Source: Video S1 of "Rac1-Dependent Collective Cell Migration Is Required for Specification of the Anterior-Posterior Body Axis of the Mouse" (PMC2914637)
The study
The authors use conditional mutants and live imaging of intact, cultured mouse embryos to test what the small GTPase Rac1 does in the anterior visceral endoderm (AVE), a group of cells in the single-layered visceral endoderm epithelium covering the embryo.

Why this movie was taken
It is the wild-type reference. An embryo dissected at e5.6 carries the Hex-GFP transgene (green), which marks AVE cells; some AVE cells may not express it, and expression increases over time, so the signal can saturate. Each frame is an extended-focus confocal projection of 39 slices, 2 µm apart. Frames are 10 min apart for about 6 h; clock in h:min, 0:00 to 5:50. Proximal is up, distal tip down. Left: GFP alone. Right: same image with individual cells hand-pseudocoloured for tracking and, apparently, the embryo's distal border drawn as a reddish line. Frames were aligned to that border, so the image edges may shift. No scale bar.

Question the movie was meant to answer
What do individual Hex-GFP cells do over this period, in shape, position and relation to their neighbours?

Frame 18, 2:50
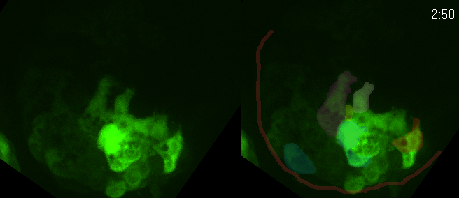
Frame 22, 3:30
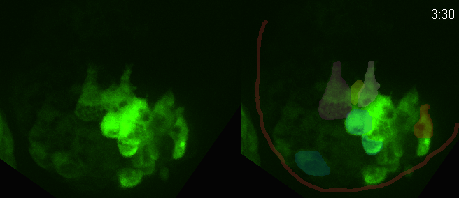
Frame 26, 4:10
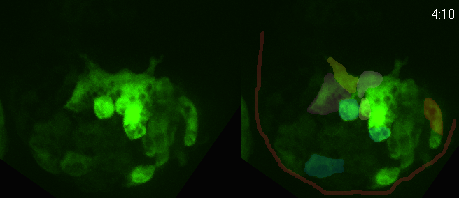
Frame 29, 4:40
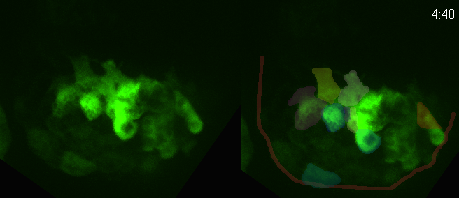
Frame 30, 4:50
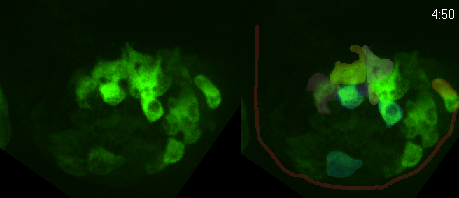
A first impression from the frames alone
Process tips reach the future front line early, and the bodies then close up beneath them. Seen: judged by eye against the drawn distal border, the farthest proximal tips are already close to their final level by about 2:40 to 3:30 and then change little, although different cells carry them (front cell and stalked neighbour, then the small cell, then the flat front). Over the same period the original leader and its probable daughter move up by about a cell diameter or more, so the gap between tips and bodies shrinks until the front is smooth at 5:50. Established: AVE cells stop near the epiblast-extraembryonic boundary in other embryos. Inference: the processes may have found a stopping line hours before the bodies arrived, with bodies drawn up to held tips. Halted migration would then begin at the tips and only later involve the bodies. Embryo rotation and a curved surface could compress proximal distances and mimic a fixed tip line.

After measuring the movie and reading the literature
Migrating embryo cells reach out, then close up
In one filmed mouse embryo, long processes from a migrating cell group came near their final height about three hours before the end while cell bodies lagged and partly caught up, but the processes still crept further, pulled back and were replaced, so the film does not show that they had found a stopping line.

First, what the claim needs and lacks. To say that tips found a stopping line, one needs a marker of the epiblast/extra-embryonic border, 3D registration, and evidence that tips stay attached. None can be had from this movie. The tests that could be run came out mostly against it.

What is seen, in one embryo: process tips stalled at 81-98 px above the distal border from 0:20 to 1:40, climbed about 32 px in the next hour, and averaged 123 px at 2:30-3:00 against 127 px at the end. The original leader's body rose from about 58 to 87 px and its probable daughter from about 34 to 65, each about a cell diameter. The distance from front tip to the leader's body fell from about 65-70 to 37 px. So the first reader's picture is roughly right.

What counts against a fixed line: unpainted GFP tips kept advancing at 5 of 5 thresholds, by 5-10 px/h; painted tips rose to 140 px at 4:50-5:10 and then withdrew, so the last part of the closing is mainly retraction. The leader's body had first dropped from about 71 px, so its net rise since 2:00 is only about 16 px. The purple gap did not close before 5:00. Only 1 of 3 measurable process-bearing cells ended with its body near its own highest tip; purple and yellow ended over a cell diameter short. The purple process collapsed at 3:50-4:00 and the yellow cell emerged into the front. Turning of the embryo is plain: teal sinks while red rises 20 px/h.

Video S2 supports the pattern only in part. Over 3:20-5:40 its tips show no net advance and its gap closes at 3 of 3 thresholds, but until 4:40 tips still rise at 2 of 3. The front-height measure also rises in a non-migrating Rac1 mutant (S11), where the gap does not close.

The best reading is known biology: processes extend, retract and are replaced, bodies follow with a lag, and the group stops at the border. The source paper says projections may probe the path, that bodies follow them, and that protrusive activity ended at the boundary; Figure S8 shows the trailing cell of this embryo doing the same. Others describe the barrier and a surge followed by deceleration near it. What remains new is a tip-versus-body height comparison in one embryo. Cause and mechanism are untested.

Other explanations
1. Tips find and hold the stop line and bodies are drawn up to them: about 8% for tips sensing a border, under 3% for held tips. Tests needed and not possible here: a border marker, 3D registration, tracking each tip's attachment. Tests run and against it: residual tip advance at 5 of 5 thresholds; overshoot of about 17 px then withdrawal; an earlier 80 min stall about 30 px below; the purple process collapses at 3:50-4:00; 1 of 3 bodies ends near its own tip level. For it: early and final levels agree within about 4 px.
2. Projection artefact (curvature, rotation, redrawn border): about 30% as a substantial contributor, under 10% as the whole. For: teal sinking, red rising, blue dropping then rising, correlated jumps, a 23 px tip jump at 4:40-4:50. Against: the tip-body gap needs no border. Foreshortening could still alter the gap; untested.
3. GFP brightening or painting: under 5% as cause of the tip plateau, since brightening raises tips; but it can mimic front advance, as S11 shows.
4. Front smoothing by newly emerging cells: contributes; yellow emerges between purple and pink and forms much of the final edge.

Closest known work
Nearest: PMC2914637 (source, opened). Same embryo; projection first, body follows, stop at the border with protrusive activity ending. Left as new: only the tip-versus-body height comparison in this one embryo, with partial support in S2.
PMC3042994 (opened in passages): AVE halts abruptly at extra-embryonic VE, whose cells intercalate little; an apical actin shroud is in place before AVE cells arrive; cells ahead are squashed and displaced laterally. No tip-versus-body timing in those passages.
PMC11511681 (opened in passages): AVE cells surge, then decelerate near the boundary (inflection about 120 min); basal projections emerge and retract. No tip-versus-body arrival in those passages.
PMC4216468 (review, opened in passages): halt at the junction, then lateral movement without projections.
PMC3274502, PMC6553843, PMC12548847: search results only.

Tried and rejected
Single fixed-threshold tip height: biased by brightening. Panel registration capped at ±3 px: redone. Failed painted-tip values at 0:40, 0:50, 2:50, 3:00: replaced with tops from a check. Fixed thresholds on S11: tips and front rise 13-19 px/h without migration, so they were replaced by brightness-normalised thresholds, which still leave a rise at 2 of 3 for tips. My earlier claim that S2 fully repeats the pattern is narrowed for that reason. µm scale not used: my estimates from the Figure 7A and 7B bars did not agree.

